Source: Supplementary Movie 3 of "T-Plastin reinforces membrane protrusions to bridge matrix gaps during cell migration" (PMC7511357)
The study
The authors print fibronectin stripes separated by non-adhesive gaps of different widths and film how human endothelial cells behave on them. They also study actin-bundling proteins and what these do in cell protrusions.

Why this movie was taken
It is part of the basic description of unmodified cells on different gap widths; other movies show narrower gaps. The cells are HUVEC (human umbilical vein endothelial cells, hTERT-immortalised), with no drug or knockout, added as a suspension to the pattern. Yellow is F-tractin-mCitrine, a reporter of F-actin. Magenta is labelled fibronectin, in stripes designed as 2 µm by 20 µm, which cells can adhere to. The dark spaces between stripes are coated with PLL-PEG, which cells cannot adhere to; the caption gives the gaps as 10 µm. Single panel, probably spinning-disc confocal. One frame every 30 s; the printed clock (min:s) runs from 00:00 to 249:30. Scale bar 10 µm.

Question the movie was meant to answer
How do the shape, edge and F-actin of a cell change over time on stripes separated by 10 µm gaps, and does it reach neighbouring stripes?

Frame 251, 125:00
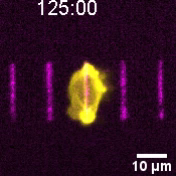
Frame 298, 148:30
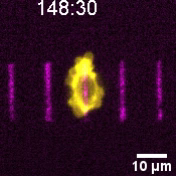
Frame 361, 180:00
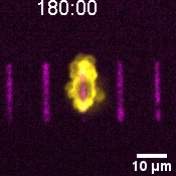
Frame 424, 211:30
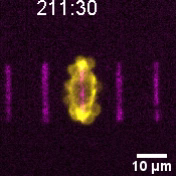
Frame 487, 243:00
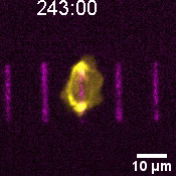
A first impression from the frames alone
After almost two hours of stable ends, the cell starts to seesaw along its stripe. Seen: until about 110 min both ends stay on or past the stripe boundary. From about 115:00 one end swells past the fibronectin while the other draws back, then they reverse, irregularly, with reversals mostly 5-20 min apart. Up to about 4 µm of stripe is bared. Known: confined contractile cells can show cortical oscillations, usually with periods of about a minute or less. Inference: a slower shuttle that starts late suggests tip adhesion weakens with time, so that contraction at one end can pump cytoplasm to the other. It resembles failed polarisation on a track too short to migrate along. Both ends withdraw together around 205:30-208:00, so pure alternation is not the whole mechanism.

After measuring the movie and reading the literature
One stuck cell starts see-sawing along its strip
In one movie, a human vessel-lining cell stuck on a single 20 µm strip of adhesive protein held both ends in place for over an hour, then began pulling in one end and then the other, mostly in turn, until filming stopped more than two hours later; the cause was not tested.

This is one cell in one movie, and its mechanism cannot be tested here. What it does is nevertheless clear.

A spreading endothelial cell often escapes its first strip of fibronectin by reaching the next. This one does not: the next strips are 10 µm away. The source paper uses it to show failed crossing and blebbing, and plots area only for the first hour. I found no mention of what follows.

From 30 to 100 min both ends sit 1-2 µm beyond the strip, with small, unrelated movements (r = -0.08). Small alternating dips begin near 99 min. From 115 min the ends move in opposition (r = -0.56, p = 0.001), and 16 of 17 successive retractions switch end. The count holds for cut-offs from 0.6 to 2.0 µm but not among the deepest dips alone (8 of 11, p = 0.07). Both ends are withdrawn together in 2% of frames, against 12% by chance; all lie at 205:30-207:30. Up to about 4 µm of strip is bared. Cycles are irregular, mostly 11-21 min.

Artefacts do not explain it. Saturating the late frames leaves the alternation intact, and early ends are quiet at every threshold. Left and right edges do not alternate.

The first reader's mechanism is only partly supported. Area at the two ends swings in opposition while the dim core stays put, so the ends exchange shape rather than the cell sliding. Whether contraction pumps cytoplasm, or adhesion has weakened, was not observed. I tested the order of events. The withdrawn end is usually back over the boundary before the other crosses inward (13 of 16), yet at outer positions the order reverses (6 of 20). So the other end starts to leave before the first is fully out, and the movie does not decide between pumping, tension-driven slipping and a signalling oscillator. Light damage could be the trigger.

Repetition is unknown. Movie 7, the only other cell long on one strip, shows weak early jitter (r = -0.40) and never bares its strip, but it is a knockout and leaves too early. A fixed cell on 10 µm gaps spans several strips, so this confinement is not universal.

The nearest opened paper, PMC11062138, already describes steady and oscillating spread states with spontaneous transitions; its measured clear oscillations are in phase, and antiphase occurs in a model of moving cells. PMC9395190 describes two-ended cycles in stalled fibroblasts. What remains new is the antiphase pattern in this stationary, blebbing endothelial cell. The authors' other 10-16 µm recordings beyond two hours would be the first check.

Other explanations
1. Rho/Rac or polarity oscillator acting at both ends, about 25%. For: minutes-long, alternating, like reversals on short lanes. Against: core does not translate; the edge is blebs. Not separable from the main reading without reporters.
2. Separate retractions made frequent by failing health or light damage, about 15%. For: late onset, one cell, clipped F-tractin total down about 40% (includes bleaching), area 229 to 191 µm². Against: 16 of 17 switches, joint withdrawal 1.9% against 11.8%. Damage could still trigger a coupled oscillation.
3. Microtubule weakening raising Rho/myosin activity as the trigger; compatible with the main reading, so not counted separately. For: microtubule drugs cause endothelial blebbing (PMC7339229) and back-and-forth cells (PMC9395190). Against: no drug here, no marker, and in PMC9395190 the ends were in phase under nocodazole.
4. Artefact of saturation, bleaching, drift or threshold, under 2%.
5. Same motion hidden early, under 3%: survives simulated saturation, absent at all thresholds early.

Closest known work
- PMC11062138 (opened, passages), nearest: review of cells on one-dimensional lanes. A steady spread state and a spread state with both ends oscillating are both described, with spontaneous transitions between states; short lanes give quasi-periodic reversals. This is the same kind of switch. Differences: detailed data are from MDA-MB-231 cells; clear oscillations there are in phase and noisy ones have no fixed phase; antiphase appears in a model (Ron et al.) for the moving oscillatory state, not for a stationary cell.
- PMC9395190 (opened, passages): fibroblasts in 3D matrix with contraction cycles at both ends (about 5-11 min); non-migrating cells go back and forth; cytoplasts reverse about every 36 min. Different: 3D, fibroblasts; ends in phase under nocodazole.
- PMC12392504 (opened, passages): model of hopping or tug-of-war on micropatterns. Different: motile, non-blebbing cells.
- PMC7339229 (opened, passages): endothelial blebbing via FAK/Rho/ROCK. No end alternation in the passages returned.
- PMC7380942 (abstract only): Rho/Rac waves at front and rear.
Left as new: the mostly antiphase pattern in a stationary blebbing HUVEC on a 20 µm line, in one cell.

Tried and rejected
- Relay claim (one end re-spreads fully before the other lets go): holds at the stripe boundary (13/16) but falls to 10/17 and then reverses to 6/20 at outer levels; withdrawn.
- Alternation among only the deepest retractions (2.5 µm prominence): 8/11, p = 0.07.
- Strict periodicity: autocorrelation peaks weak.
- Frames 201-231 alone: r = -0.53, p = 0.08, too short to date the onset by correlation.
- F-actin leading retraction: suggestive only.
- Largest-segment tracking: splits the late cell at thresholds of 100 and above, false r near -0.98; replaced.
- First movie 7 run used a misread scale bar; redone.
- Side-to-side control: left and right edges not antiphase, r = +0.36 early, 0.03 late.
- Ten literature searches used, several without a match; absence holds only for the openly licensed papers searched.

